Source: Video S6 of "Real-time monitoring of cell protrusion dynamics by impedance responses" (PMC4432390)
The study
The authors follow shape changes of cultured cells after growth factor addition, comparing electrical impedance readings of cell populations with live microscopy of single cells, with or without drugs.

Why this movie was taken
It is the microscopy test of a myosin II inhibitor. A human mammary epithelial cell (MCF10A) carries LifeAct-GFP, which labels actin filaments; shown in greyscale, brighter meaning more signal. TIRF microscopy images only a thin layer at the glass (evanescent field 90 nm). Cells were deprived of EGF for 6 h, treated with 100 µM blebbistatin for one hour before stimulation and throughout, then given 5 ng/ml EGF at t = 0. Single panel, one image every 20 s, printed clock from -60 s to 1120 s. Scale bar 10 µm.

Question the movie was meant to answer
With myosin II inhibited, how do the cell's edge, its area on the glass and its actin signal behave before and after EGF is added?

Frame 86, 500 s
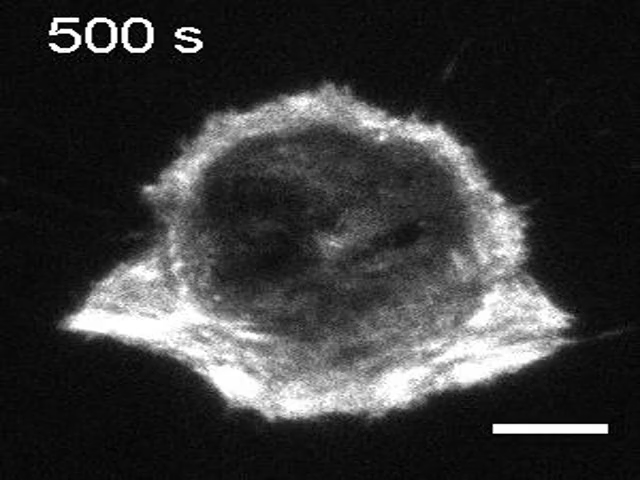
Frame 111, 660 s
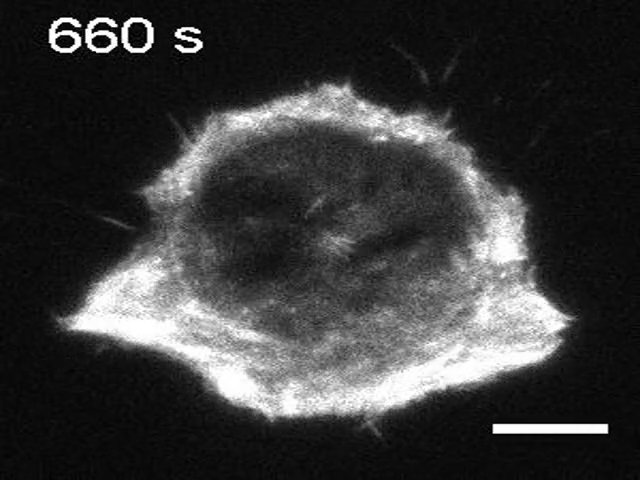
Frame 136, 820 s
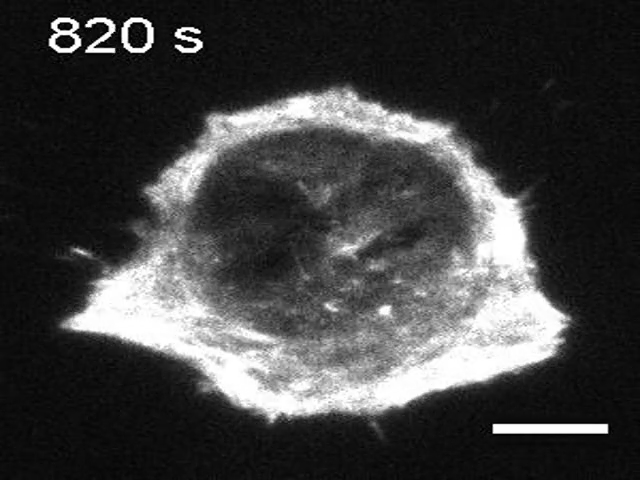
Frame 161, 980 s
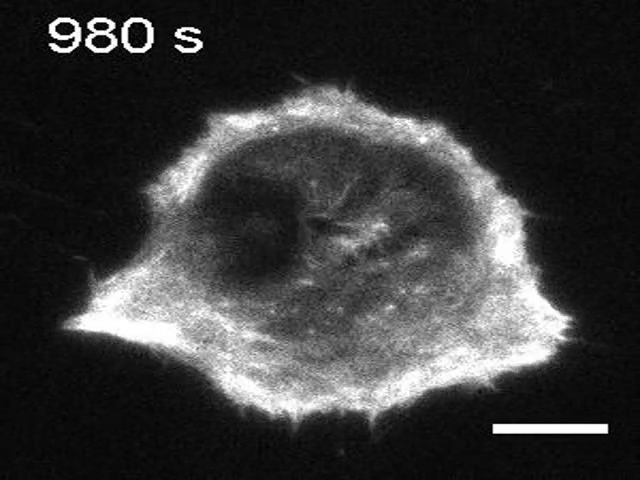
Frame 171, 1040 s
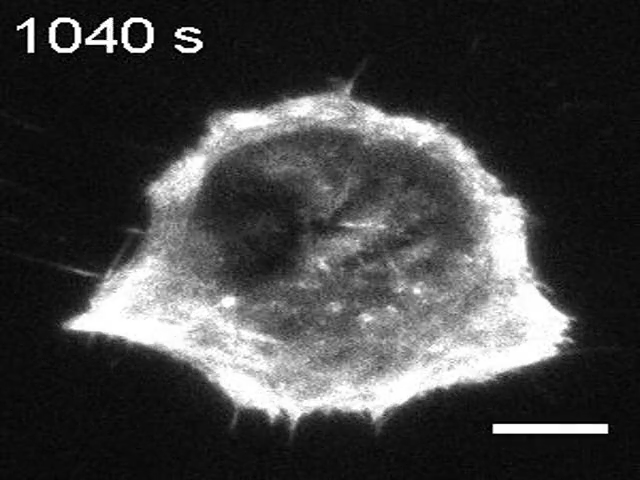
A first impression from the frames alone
A thin straight actin rod under the base turns into a star-like figure and then a patch of fine radiating strands. The notes follow the central streak but not this second structure. The frames show a straight rod, roughly 2 µm long, holding its place and angle from about 580 to 720 s. At 740-780 s it carries crossing arms, and from 840 to 1000 s the same area holds several fine strands diverging from near the edge of the dark zone. Actin stars and asters that form without myosin II activity are known from other cultured cells, so this cell may be building a similar self-organised cortex by Arp2/3 or formin assembly. That link is inference; a basal membrane fold coated with actin is the main alternative.

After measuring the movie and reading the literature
Short actin rod bends under a drugged cell
Under the single filmed cell treated with a myosin blocker, a two-micrometre actin rod appears once, stays nearly straight for about three minutes, then bends or sprouts a side arm and gives way to other fine strands, but a star shape is measurable in only one image and its cause is untested.

The tests that would settle the cause cannot be run: no membrane marker, no Arp2/3, formin or myosin label, 20 s sampling and one blebbistatin cell. Everything below is 1 event in 1 cell.

The rod is real. A 40-50° line is absent in 4 of 4 images at 460-520 s and found in 13 of 14 images at 540-800 s. In 6 of 6 images at 560-660 s it exceeds 10 robust SD, at about twice its flanks. It lengthens from 1.15 to about 2.1 µm, and slides about 1 µm along its own axis by 700 s. It is not perfectly rod-like: hooked at 580 s, broken at 720 s, and missed by a stricter segmentation in 5 of 8 images at 560-700 s.

The star is not confirmed. Three arms are measurable in 1 of 17 images (740 s); 760 s gives two and 780-800 s a bent line. At 820 s nothing passes threshold; later lines lie at other angles, 1-3 µm away. An intensity step of unknown cause happens at 820 s. Correlation cannot tell continuity from static background, and patch area shows no trend. Descent of the strands from the rod is therefore unproven.

Self-organisation without myosin is not supported. Basal lines occur in 3 of 5 other movies, none with blebbistatin, and one (HGF) shows a branched fan. Yet those lines are partly thick, persistent bundles present before stimulation, and the best matched control, EGF alone, gives zero lines in 20 of 20 images, perhaps because its brighter interior raises the threshold. The rod-to-Y sequence was seen in 0 of 5. I therefore hold ordinary turnover of short basal bundles at only 50%. Interior lines rise from about 0.8 to 4.2 per image after 540 s, so the rod is part of a wider late gain. A coated membrane fold is 25%: late strands follow dark cavities, although the early rod has equal flanks. A true star is 7%. Blebbistatin at 100 µM may precipitate or be lost in blue light.

The paper does not report it. Figure 6E jumps from 260 to 1120 s and marks only lamellipodia; the supplement adds only a legend. The nearest opened paper shows new basal bundles in U2OS made by myosin pulses and almost abolished by a blebbistatin derivative. What is left as new is one short bundle forming in nominal blebbistatin, in one cell: a modest lead.

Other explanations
1. Actin-coated basal membrane fold or change in membrane height: about 25%. For: dark cavities lie beside the structure; late lines at 900-1060 s run along their edges; an intensity step of unknown cause at 820 s. Against, for the rod only: flanks are near-equal at 580-660 s, so it is not just the border of a dark zone. A coated fold could also have equal flanks; a membrane marker is needed.

2. Myosin-independent star or aster (the reader's reading): about 7%. For: one three-arm image at 740 s and nominal myosin II inhibition. Against: 1 of 17 images, no stable centre, later lines at other positions, a fan without the drug. Nucleator untested.

3. Partial return of myosin activity through blue-light loss or precipitation of blebbistatin: about 6%, inference. For: blebbistatin is light-sensitive and poorly soluble above 10 µM. Against: the paper reports no retraction and segmented area does not fall back. Myosin not imaged.

4. Fluorescent blebbistatin precipitate: about 3%. For: aggregates disturb GFP imaging. Against: the line lengthens, hooks and disperses.

5. Noise, compression or focus alone: about 2% for the rod (6 of 6 images above 10 SD), higher for the later strands.

Unresolved remainder: about 7%, including unrelated filaments entering the same area.

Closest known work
NEAREST: PMC7877910 (opened in part; eLife 2021). TIRF with LifeAct of U2OS cells: basal cortical meshwork is bundled by myosin II pulses, about 80% under the nucleus; with 50 µM para-aminoblebbistatin the pulses continue but cortical stress fibres are almost abolished. Same: new basal cortical bundles, minutes scale. Differs, and all that is left as new: one 2 µm line forming in an MCF10A cell in nominal blebbistatin, with no adhesion, myosin or nucleus marker.

PMC5316839 (opened in part; Nat Commun 2017): vortices, stars and asters in HeLa basal cortex, Arp2/3-driven, persisting under Y27632; cites simulations in which bundles start stars. Differs: eTIRF-SIM at 1 frame/s, clear centre-and-arm figures, Arp2/3 marker.

PMC4370635 (opened in part): ventral actin rosettes in MDA-MB-231, also induced by EGF, expanding and disassembling in minutes. Differs: cortactin rings, not lines.

PMC4886532 (opened in part): blebbistatin light sensitivity and fluorescent precipitates; a control concern.

PMC5708734 (not opened, abstract only): sub-micron cortical actin clusters.

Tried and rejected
Noise: rejected for the rod (6 of 6 images at 560-660 s above 10 SD). Drift: registration within 0.4 px at 600-700 s, about 3 px late, probably edge change; too small to explain the rotated lines. Dark-zone border: rejected for the rod at 580-660 s by flanks; not rejected for the late strands. Threshold segmentation: object found at 580, 600, 660 and 720-820 s only, missing other rod images and everything after 820 s. Patch area above 1.3 times median: fluctuates without trend, so it does not support a growing patch, although the kymograph shows gradual local broadening. Patch correlation: not diagnostic. Arm scan: depends on the centre chosen and is noisy. Control line counts: depend on brightness, contrast and thick bundles; the EGF-only zero goes against my reading. Not run: automatic rod-to-Y search in the other movies, which were compared by eye.

